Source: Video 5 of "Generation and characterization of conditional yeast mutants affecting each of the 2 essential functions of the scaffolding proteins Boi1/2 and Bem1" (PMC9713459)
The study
The authors image the related scaffolding proteins Boi1 and Boi2, and their partner Bem1, in living budding yeast (Saccharomyces cerevisiae), and make conditional mutants to ask what these proteins do in polarized growth. Earlier work had linked Boi1/2 to exocytosis of secretory vesicles.

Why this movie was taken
It follows a similar two-colour movie of cells with normal BOI1. Here the cells lack BOI1 (boi1Δ), so Boi2 is the only one of the pair present. They carry Boi2-mNeonGreen, tagged at its own gene, and mScarlet-Sec4, a Rab that marks post-Golgi secretory vesicles. Green is presumably Boi2 and magenta Sec4; the file has no colour key. Live spinning-disk confocal imaging; the related still figure used a single plane at the bottom of the cell with 50 ms exposures, probably the same here. One panel, 100 frames; the printed clock runs from 0 to 49.5 s, about 0.5 s per frame. Scale bar 2 µm.

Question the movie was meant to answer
In cells without Boi1, where are the Sec4-marked vesicles relative to Boi2, and how do they move?

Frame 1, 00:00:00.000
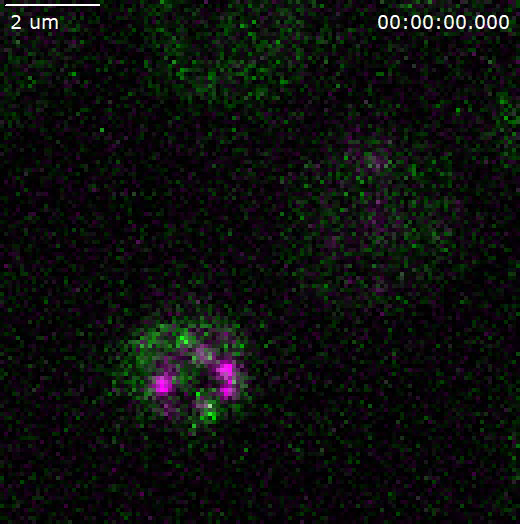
This budding yeast cell is concentrating both its secretory vesicles and its Boi2 scaffold in one region about 2.5 µm across, most likely a growing bud; the fainter body beside it may be its mother. In budding yeast generally, myosin V (Myo2) carries vesicles along actin cables into the bud. There the Rab Sec4, in its GTP-bound form, engages the exocyst, which tethers them to the plasma membrane before SNAREs fuse them, supplying membrane and wall-building enzymes. Boi1 and Boi2 bind membrane lipids and polarity proteins and have been linked to this exocytosis. With Boi1 deleted, the movie asks where vesicles sit relative to Boi2 alone, and how they move.

Polarized delivery evidently persists without Boi1, since Sec4 is strongly enriched here and weak in the neighbouring body. Taking the presumed marker assignment, Boi2 forms an uneven, patchy band around much of the region, probably cortical. Sec4 gathers into a few bright spots on opposite sides, mostly beside or just inside Boi2 patches, with only limited overlap. Vesicles are roughly 100 nm wide, below the resolution limit, so each spot could be one vesicle or several. A single frame cannot separate tethered vesicles from passing ones.

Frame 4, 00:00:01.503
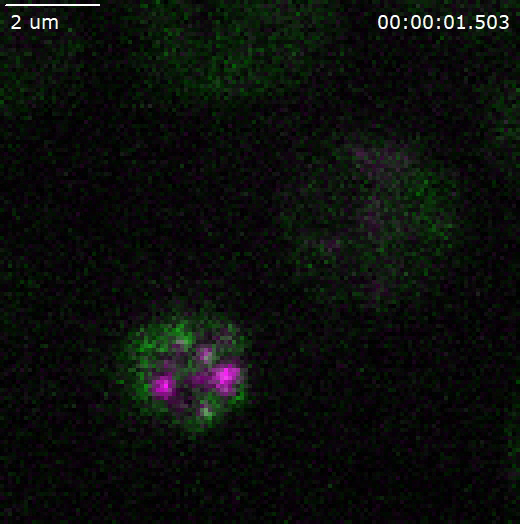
Some Sec4-marked vesicles are staying put inside the bud while others rearrange, as expected if a held population coexists with a mobile one. The bright spot on one side shifts by less than about 0.1 µm in 1.5 s. In other yeast work, Myo2 carries vesicles at about 3 µm/s, fast enough to cross this bud within a second, and single vesicles tether for about 5 s before fusing; longer published times probably reflect slower imaging and sites where several vesicles tether in turn [PMC9671497]. This spot is therefore not in sustained transport in the plane; it is probably tethered, or is a cluster being replenished.

On the opposite side, two Sec4 spots about 0.4 µm apart blend into one broader mass, and a weaker Sec4 streak extends from it toward the bud centre. Vesicles probably shifted or joined there, but fusion cannot be inferred. Each displayed image blends about three successive exposures, so a quick hop would look like a smear or slow drift lasting about 1.5 s.

Boi2 keeps its patchy distribution. Two small sites combine both markers throughout, so limited overlap with Sec4 persists, while the brightest Sec4 spots still lie beside Boi2.

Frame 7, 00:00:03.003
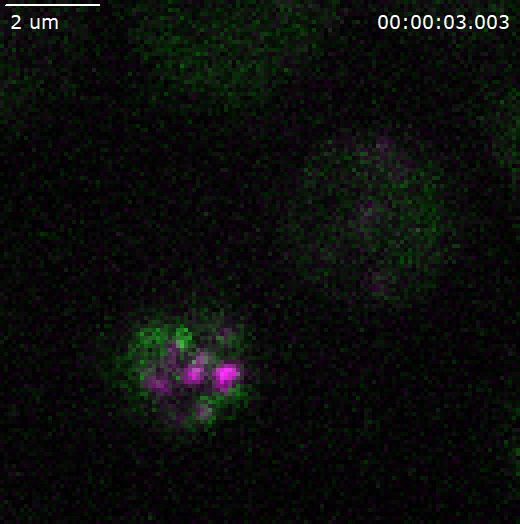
The bud is redistributing its Sec4-marked vesicles within about a second: one held group dims where it sits while another gathers near the middle. The spot that had stayed put weakens over successive frames and spreads into a dim patch, with little displacement. That is compatible with vesicles fusing and shedding Sec4, but also with a cluster scattering or leaving the thin focal plane; without a membrane or exocyst marker, fusion cannot be claimed.

Meanwhile the weak Sec4 streak condenses into a compact spot about 0.7 µm from the large opposite cluster, which stays bright and nearly stationary. Vesicles have probably slowed and collected there, or entered focus. If the plane skims the bud's bottom, this central site could itself be cortical.

The new Sec4 spot abuts a small site containing both markers, but the overlap is only partial. Boi2 patches rearrange much less, as expected of a cortical scaffold, and do not visibly travel with the changing Sec4 spots.

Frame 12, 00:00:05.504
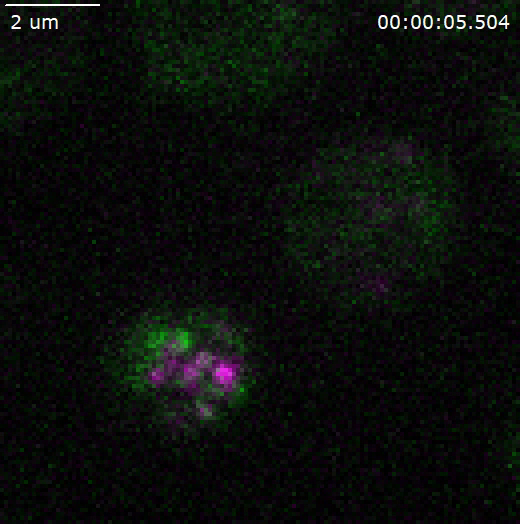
The bud's Sec4-marked vesicles are now mostly jostling locally, with no long-range transport visible in this plane. The group that had dimmed and spread gathers again within about a second into a compact spot, roughly 0.2 µm from where it had dispersed. It regains only about half its original brightness, so some vesicles probably loosened and regrouped while others were lost from this plane by fusion, dispersal or a focus change; replacement by new arrivals would look the same.

The central spot meanwhile weakens and broadens in place, so its gathering was brief. The largest cluster has now held its position for 5.5 s, only slightly less intense, which fits a tethered or continually resupplied group. Across the bud, Sec4 in this plane falls by about a tenth in 2.5 s while Boi2 falls less, a first hint that vesicles are leaving the plane or fusing faster than they arrive.

Sec4 also overlaps more with the edge of the strongest Boi2 patch. Together with the two persistent dual-marker sites, this suggests vesicles can dwell at Boi2-rich cortex without Boi1. Yet the largest cluster remains mostly beside Boi2, so strong local Boi2 enrichment does not seem necessary to hold vesicles there.

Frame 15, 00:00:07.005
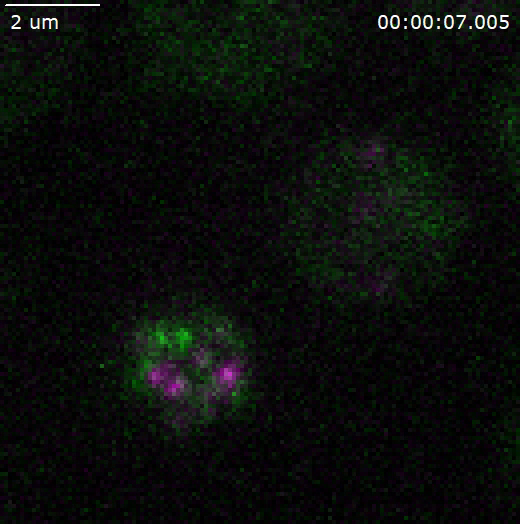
The bud is now shifting one vesicle group through its interior, while Boi2 patches mostly stay where they are. The central Sec4 group, weak and broad at 5.5 s, leaves that position and tightens into a distinct spot about 0.45 µm farther from the largest cluster, beside the group on the opposite side. Most of the displacement falls within the first second, with shortening steps after it. Because each displayed image blends about three exposures, a single quick hop would look like this drift, so the apparent 0.3 µm/s is only a lower limit and a short motor-driven move is not excluded. Sequential arrival of different vesicles could look similar. Weak Boi2 signal remains at its edge, too faint to show co-movement.

The largest cluster stays in place but dims clearly, which fits losing vesicles by fusion, dispersal or a focus change. One of the two dual-marker sites also fades. Sec4's overlap with the strongest Boi2 patch drops away over about a second while Boi2 remains, so my earlier suggestion of vesicle dwelling there is not supported; it was probably a brief visit.

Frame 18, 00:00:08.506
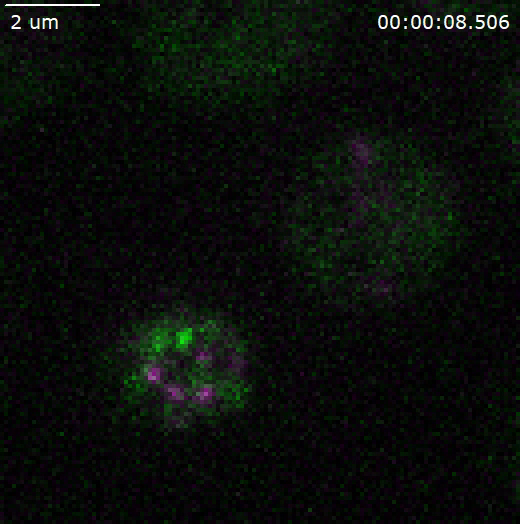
The bud's longest-held vesicle group now breaks up while a new one assembles about 0.6 µm away, and Sec4 is being lost from this plane overall. The largest Sec4 cluster, in place since the start, loses over a third of its brightness in the first half second and about four fifths by 8.5 s, leaving a thin, faint patch along the bud edge. A quick release would be drawn out this way by the blending of successive exposures. The thin spread suggests some loosening. However, Sec4 across the bud falls by about a fifth in the same 1.5 s while Boi2 and the neighbouring body's Sec4 hardly change, so this is not only rearrangement within the plane. Bleaching or a whole-cell focus shift is unlikely to explain it; many vesicles must have fused, moved out of the thin plane or dispersed.

The new Sec4 spot is dim at 7.5 s, compact by 8.0 s, and then holds. Vesicles released from the cluster could supply it, but no travel between them is resolved and it contains less signal than was lost.

Across the bud, one Sec4 group stays put, while the recently shifted group barely moves and fades. The strongest Boi2 patches remain without gaining Sec4. Boi2 does not visibly gather as vesicles leave or collect, so local changes in Boi2 density do not appear to drive this turnover.

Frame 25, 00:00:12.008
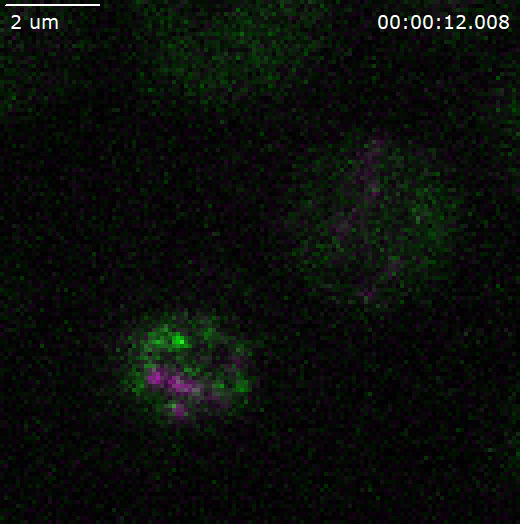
The bud's vesicle groups are now gathering toward one another on one side, without a visible long run. The group that had moved earlier and the newly assembled spot start about 0.65 µm apart, close to about 0.45 µm by 10.0 s, and blend into one elongated mass by 11.0 s. That mass brightens and then shifts toward the long-held Sec4 group, which barely moves. Its final approach covers about 0.3 µm within roughly half a second, after the two spots had stayed nearly still for several frames, so vesicles probably waited at short-lived holding sites and hopped between them, perhaps along short actin tracks. Three-exposure blending hides how fast each hop was, and turnover of vesicles within each group could look the same.

The central Sec4 spot fades by 11.5 s, while another brightens near the bud edge by 12.0 s; no path connects them. Sec4 in this plane has stopped falling and recovers slightly, so some arrivals are likely.

The strongest Boi2 patches still lack Sec4. However, weak Boi2 overlaps the new spot from about 9.5 s and remains at one end of the merged mass. Vesicles and Boi2 may therefore associate at low Boi2 levels, though unresolved neighbours could also produce this overlap.

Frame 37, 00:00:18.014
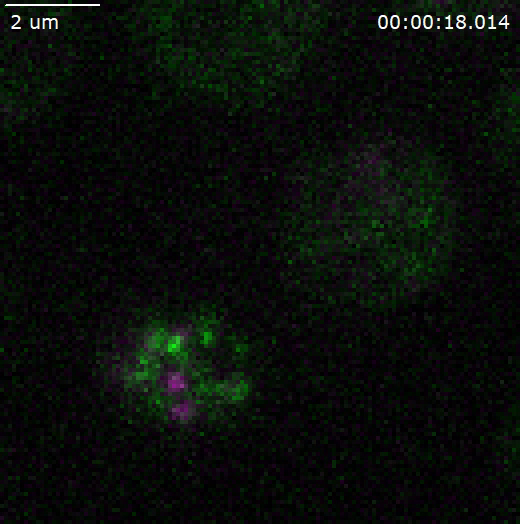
The bud briefly pools its vesicles and then breaks the pool apart, and only some stay behind. The approaching groups merge into one bright Sec4 mass by 13.0 s and remain together at 14.0 s. By 15.0 s one side has shifted about 0.3 µm toward the bud edge and become diffuse; it then fades while the other side persists as a compact spot. This partial loss suggests that neighbouring vesicles are held independently, some probably tethered. Sec4 across the bud falls by about a fifth over the same 3 s with Boi2 steady, so fusion or movement out of the plane is likelier than in-plane scattering alone.

The newer edge spot stays within about 0.15 µm throughout these 6 s, compatible with tethering or local replenishment.

Boi2's strongest patch now gains weak Sec4 at its margin from about 14 s, still present at 18 s. This partly revives the idea I had dropped, that vesicles can dwell beside Boi2-rich cortex. Another mixed site, visible at 15–16 s, fades sooner. The two main Sec4 spots still lie largely outside bright Boi2, so retention does not seem to scale with local Boi2 density.

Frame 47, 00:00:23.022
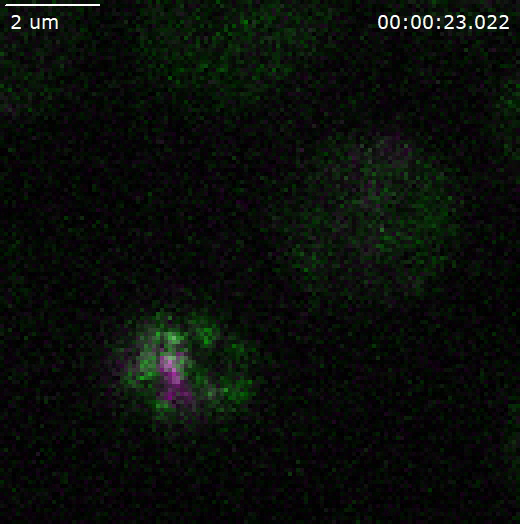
The bud first packs its vesicles into one group, then sends Sec4 toward the Boi2-rich side, where Boi2 concentrates at the same spot. The two main Sec4 spots, about 0.6 µm apart at 18 s, give way within a second to one brighter spot nearer the edge. Sec4 in the plane changes little, so the inner vesicles probably joined the outer ones, though no path is resolved. This group peaks near 19.5 s, then broadens and dims until 22 s while creeping inward, again with little change in total Sec4, which fits loosening vesicles better than abrupt fusion of the group.

Within the next second Sec4 brightens about 0.5 µm further inward, forming a streak roughly 1 µm long. The bright end advances by about 0.8 µm in about 1 s, as expected if vesicles moved along a short actin track, slower than free Myo2 transport but blurred by exposure blending. Total Sec4 in the plane rises by about a sixth from 22 to 23 s, so new vesicles also enter.

The leading end of the streak now overlaps Boi2 beside its strongest patches, the clearest overlap so far, so Sec4 does not always lie outside bright Boi2. Boi2 there rises by about 70% as Sec4 arrives, while the adjacent strongest patch loses about a third. The order is not resolved, so vesicles may bring or recruit Boi2, or both may collect at one newly favoured site. Whether vesicles tether there cannot yet be judged.

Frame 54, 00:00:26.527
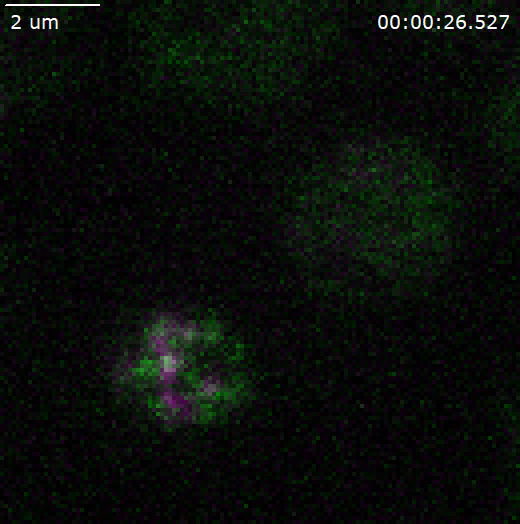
The vesicles that reached the Boi2-rich side now gather and dwell there together with Boi2 before thinning out. The streak's inner end condenses within half a second into a compact Sec4 spot, brightest near 24 s, which stays within about 0.1 µm for roughly 3 s. Boi2 peaks there at the same time, at about twice its level before the vesicles came. The spot fades gradually from 25 s. This stay is consistent with tethering, though repeated arrivals could also sustain it. Sec4 across the bud hardly falls meanwhile and weak Sec4 now flanks the site, so dispersal, or loss balanced by new arrivals, fits better than fusion alone.

This is the longest clear dwell on bright Boi2 so far, and Boi2 falls more slowly than Sec4, so the scaffold briefly outlasts the vesicles. Boi2 itself rearranges, since this site stands out while a nearby strong patch has dimmed to about half. Because both proteins rose together, the movie cannot say which recruited the other.

Elsewhere, a weak mixed site gains Sec4 by 25 s and holds it, while another Sec4 group rebuilds near the bud edge, showing that accumulation remains distributed without Boi1.

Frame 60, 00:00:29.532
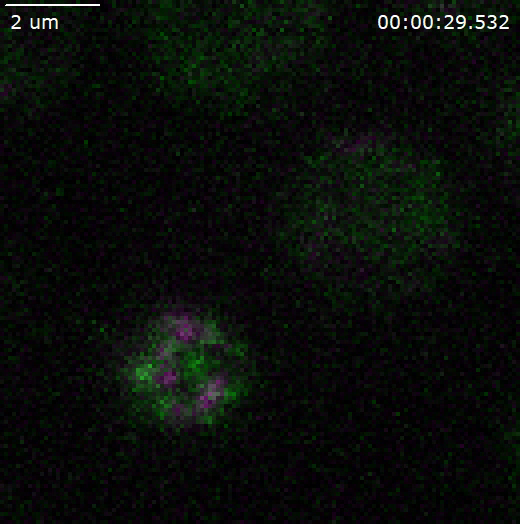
The bud shifts its vesicles from one side into several separate sites, while a Boi2 patch also turns over. The bright Boi2 site that had held Sec4 loses its distinct Boi2 focus by about 27.5 s, so the scaffold outlasted its vesicles only briefly. Sec4 remains on both flanks of it, so local Boi2 loss does not clear neighbouring vesicles. By 28 s, Boi2 has strengthened near the bud centre with little Sec4. Scaffold molecules may be reassembling there, or cortex may be coming into focus.

The Sec4 group near the bud edge condenses to a peak at 27.5 s, then fades over about 1.5 s. Meanwhile, the mixed site held since 25 s gains Sec4 and elongates to roughly 0.7 µm. Some vesicles may have crept there, but no transfer is resolved. A separate Sec4 spot appears at the opposite edge by 28 s and holds, compatible with tethering. Weak Sec4 also lingers at the neighbouring body's rim, so accumulation is not strictly confined to the bud.

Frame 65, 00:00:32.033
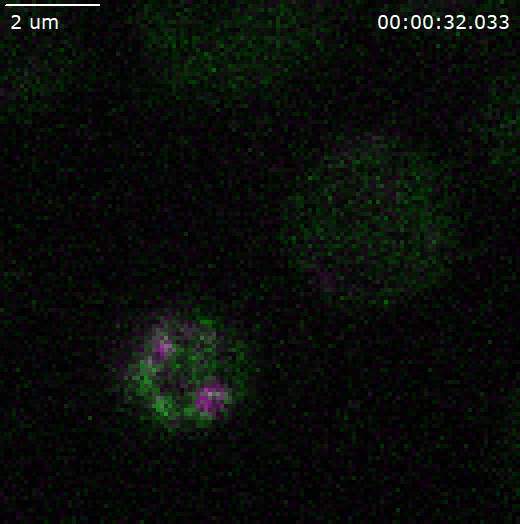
The bud is concentrating its Sec4-marked vesicles from four or more sites into two, so this is consolidation rather than the spreading seen before. Sec4 in the plane also rises by about a fifth, so new vesicles arrive while others gather. The elongated mixed site contracts by 30.5 s into the brightest Sec4 spot, holds through 31.5 s, then broadens by 32 s. It has now kept vesicles for about 7 s, longer than the roughly 5 s a single yeast vesicle tethers [PMC9671497], consistent with tethering plus resupply. The Sec4 spot nearest the bud interior fades meanwhile; its vesicles could have joined, fused or left focus, as no path is resolved.

At the opposite edge, one Sec4 spot weakens while a weak mixed site about 0.55 µm away strengthens over 2 s. This gradual exchange resembles a local handover between holding sites. Boi2 mixes with both surviving sites, but its focus near the bud centre weakens by about 31 s with little gain of Sec4, so Boi2 enrichment alone does not capture vesicles.

A faint Sec4 spot appears on the neighbouring body's bud-facing rim from about 30 s, nearly still until 31.5 s, then dimmer and 0.3 µm along the rim at 32 s. If that is the mother, it may be vesicles paused toward the bud, but no entry is seen.

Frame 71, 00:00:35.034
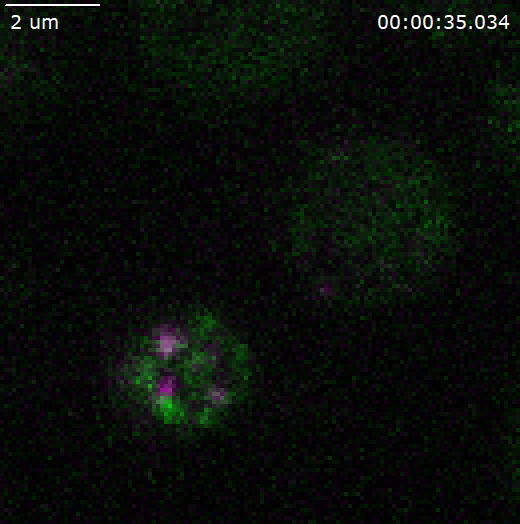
The bud now empties the site that held its main vesicle store and builds a new group beside an existing Boi2 patch. The large Sec4 cluster stays bright until 33 s, then shrinks steadily over the next 2 s to a small mixed spot. As it shrinks, faint Sec4 appears about 0.7 µm away toward the opposite side, condensing by 35 s. The matching timing suggests that some vesicles were handed over, but no path is resolved. Sec4 across the bud falls by about a fifth from 33 to 35 s while Boi2 holds, so a good part of the store fused, dispersed or left the plane instead.

The new group abuts the Boi2 patch with only marginal overlap. That patch was already strong and still strengthening before Sec4 arrived, so vesicles did not start it. It brightens by about another third alongside them; they may add to local Boi2, though one coincidence cannot establish this.

The other surviving group brightens in place by 33 s, then broadens at 35 s as its Boi2 overlap grows, compatible with resupply followed by loosening.

The compact Sec4 spot on the neighbouring body's bud-facing rim stays visible, dimmest at 33 s and clearer again from 34 s, so vesicles linger or are replaced there.

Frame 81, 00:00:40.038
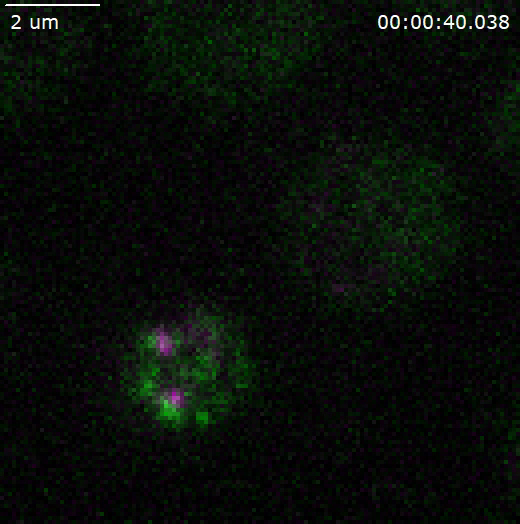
The bud now keeps its vesicles in two main sites, and one of them settles more closely against a persistent Boi2 patch. There, Sec4 stays bright for the full 5 s but shifts about 0.3 µm from beside the patch onto its margin, nearly all of it between 36.5 and 38 s and still before and after. Since Boi2 barely shifts, vesicles probably hopped along the cortex toward scaffold-rich membrane, or new arrivals replaced departing ones. This association outlasts the earlier 3 s dwell and is compatible with tethering, though overlap remains partial. Boi2 in the patch stays level despite continued Sec4 contact, so vesicles do not keep building it.

The opposite group spreads to roughly 0.6 µm at 36 s, then tightens in place by 40 s, so loosening need not end in loss. The small remnant of the former large cluster fades by about 39 s; vesicles may have fused, dispersed or left focus. Meanwhile, a compact Boi2 site nearby stands out without Sec4 by 40 s, again showing that Boi2 enrichment alone is insufficient to hold vesicles.

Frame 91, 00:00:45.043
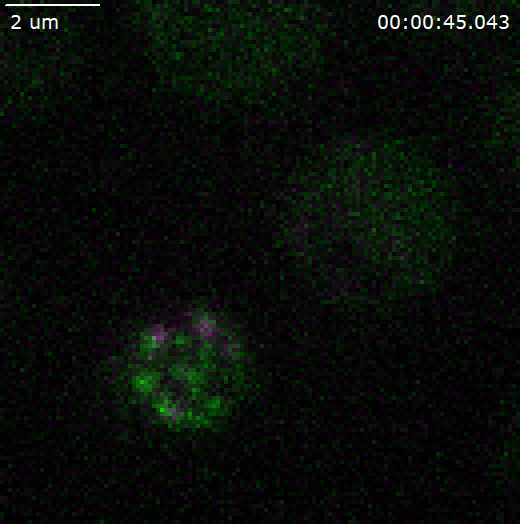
The bud is now losing vesicles from this plane, emptying its Boi2-rich site while collecting a smaller amount of Sec4 at a third site, on the edge nearer the neighbouring body. The group beside the persistent Boi2 patch loses its concentrated Sec4 within about a second. That is too abrupt for photobleaching. Sec4 across the bud falls by about a quarter from 40 to 43.5 s, to its lowest level so far, while Boi2 falls much less, so fusion, or dispersal out of the plane, fits better than relocation alone. A weak mixed signal remains there, and the Boi2 patch itself thins by 43.5 s, after most Sec4 has gone. So that settling was temporary, and the scaffold again outlasted the vesicles.

The new site had only weak mixed signal at 40 s. It gains Sec4 by 41.5 s, becomes compact by 42.5 s and then holds for about 2.5 s, compatible with tethering. It lies about 1.6 µm from the declining group, with no transfer resolved, so fresh arrivals are equally possible. Here Sec4 and moderate Boi2 largely overlap, while a stronger Boi2 patch elsewhere on the cortex gains little Sec4.

The group on the remaining side dims and creeps about 0.2 µm toward the bud edge, keeping partial overlap with Boi2.

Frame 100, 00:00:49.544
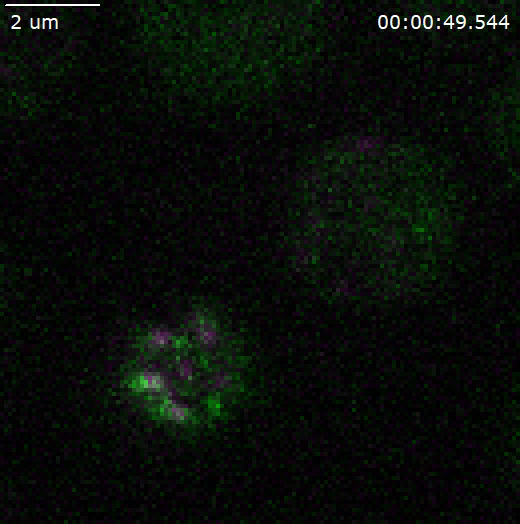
The bud is now refilling with Sec4-marked vesicles, spreading them from one held group through its interior and collecting some at a Boi2 patch that was already there. From 46 s, Sec4 extends inward from the group farther from the neighbouring body. It forms a broad patch by 47 s, reaches the Boi2-rich cortex by 48 s and condenses there by 49 s, about 0.9 µm from the source. At roughly 0.4 µm/s this is slower than a sustained Myo2 run, so vesicles probably paused along the way, although blended exposures hide short bursts. Sec4 across the bud rises by about a quarter from 45 to 48 s, so arrivals from outside the focal plane contribute as well as vesicles leaving the source.

Boi2 was in place first and then strengthens by about a third as Sec4 collects, which supports vesicles reaching existing scaffold, with the two building up together afterwards. Most of the Sec4 settles on the patch's inner side. The little Sec4 I noted at strong Boi2 was therefore temporary, yet another strong patch still lacks it.

The source and the group nearer the neighbouring body persist but dim, while a mixed site beside the newly filled patch gains Sec4. Without Boi1, vesicles still accumulate in the bud, at changing sites that only partly match Boi2. Whether they are tethered or fuse there remains unresolved.

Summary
The growing bud collects Sec4-marked secretory vesicles, in other yeast work delivered by Myo2 along actin and tethered by exocyst for about 5 s before fusion [PMC9671497]. Boi2, presumably cortical, forms changing patches around it. Without Boi1, Sec4 stays enriched in this bud for all 49.5 s, but no holding site is permanent. At 0 s vesicle groups sit on opposite sides, mostly beside Boi2. The largest holds until about 7 s, then fades. Others merge by 13 s and separate by 15 s. At 22–23 s a Sec4 streak reaches Boi2-rich cortex, Boi2 doubles there, and both dwell for about 3 s. Sec4 consolidates into two main sites by 32 s; the brighter empties from 33 to 35 s, and a group beside Boi2 persists to about 40 s. A third site fills by 42.5 s. From 46 to 49 s, Sec4 spreads across the bud and condenses at existing Boi2. Sec4 in this plane rises and falls in waves: down by about 45% from 2 to 9 s, up to a peak at 33 s, to its lowest at 43.5 s, then partly back. Boi2 stays within about 10% of its mean, and Sec4 in the neighbouring body only declines slowly, by about 40%. Bleaching explains the slow trend but not the waves, which reflect vesicles arriving, fusing or moving in depth. Fusion was never demonstrated.

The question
Partly answered. Vesicles lie within the same bud region as Boi2, but match its patches only partially and transiently. They sit mainly beside strong Boi2 at 0 and 7 s, overlap it strongly at 23–25 s, and split between mixed sites and Boi2-poor positions at 32 and 49.5 s. Averaged over the movie, the two patterns correlate only weakly (about 0.14), near chance. Strong Boi2 without Sec4 occurs throughout. In other work too, many but not all vesicles tether at Boi2 patches [PMC9671497].

Groups alternate between holding for seconds, hopping, loosening and regrouping. The clearest moves cover about 0.8 µm in 1 s (22–23 s) and 0.9 µm in about 2 s (46–48 s). These speeds are lower limits: each image blends three exposures about 0.5 s apart, and the plane is thin, so fast Myo2 runs would be missed. Tethering and fusion remain unresolved. In the companion movie with BOI1, Sec4 is likewise bud-enriched, waxes and wanes, and matches the scaffold somewhat better (correlation about 0.3). With one bud each, this cannot show what Boi1 loss changes.

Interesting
Vesicle groups loosen and regroup. One disperses and re-forms within 0.2 µm by 5.5 s at half its brightness; another broadens and tightens by 40 s. Local holding sites may outlast individual stays, like the tethering hot-spots reported elsewhere [PMC9671497], or focus may vary. Moderately sure of the pattern, unsure of the cause. Faster volumetric imaging with an exocyst marker (Sec3 or Exo84), then acute actin depolymerization, would separate tethering from transport.

Boi2's pattern outlasts that of Sec4: after 10 s it still resembles itself (correlation about 0.5) when Sec4 hardly does (about 0.2). Yet the strongest Boi2 patch fades after about 22 s and another builds about 1.4 µm away by 35 s. Boi2 rises with Sec4 at 23 s, but started rising before Sec4 arrived at the 35 s site, so neither simply leads. Fairly sure they rearrange; the cause, perhaps wandering Cdc42 activity, is a guess. FRAP and a Cdc42-GTP reporter would test it.

Weak Sec4 marks the neighbouring body's rim, both facing the bud (about 30–36 s) and away from it (7 and 49.5 s). If this is the mother, some vesicles may lie outside the polarized route, or be Golgi-associated. A dark gap of about 1.6 µm separates the two in this plane and no neck is seen. Low confidence; a Golgi marker (Sec7) and a bud-neck marker would help.

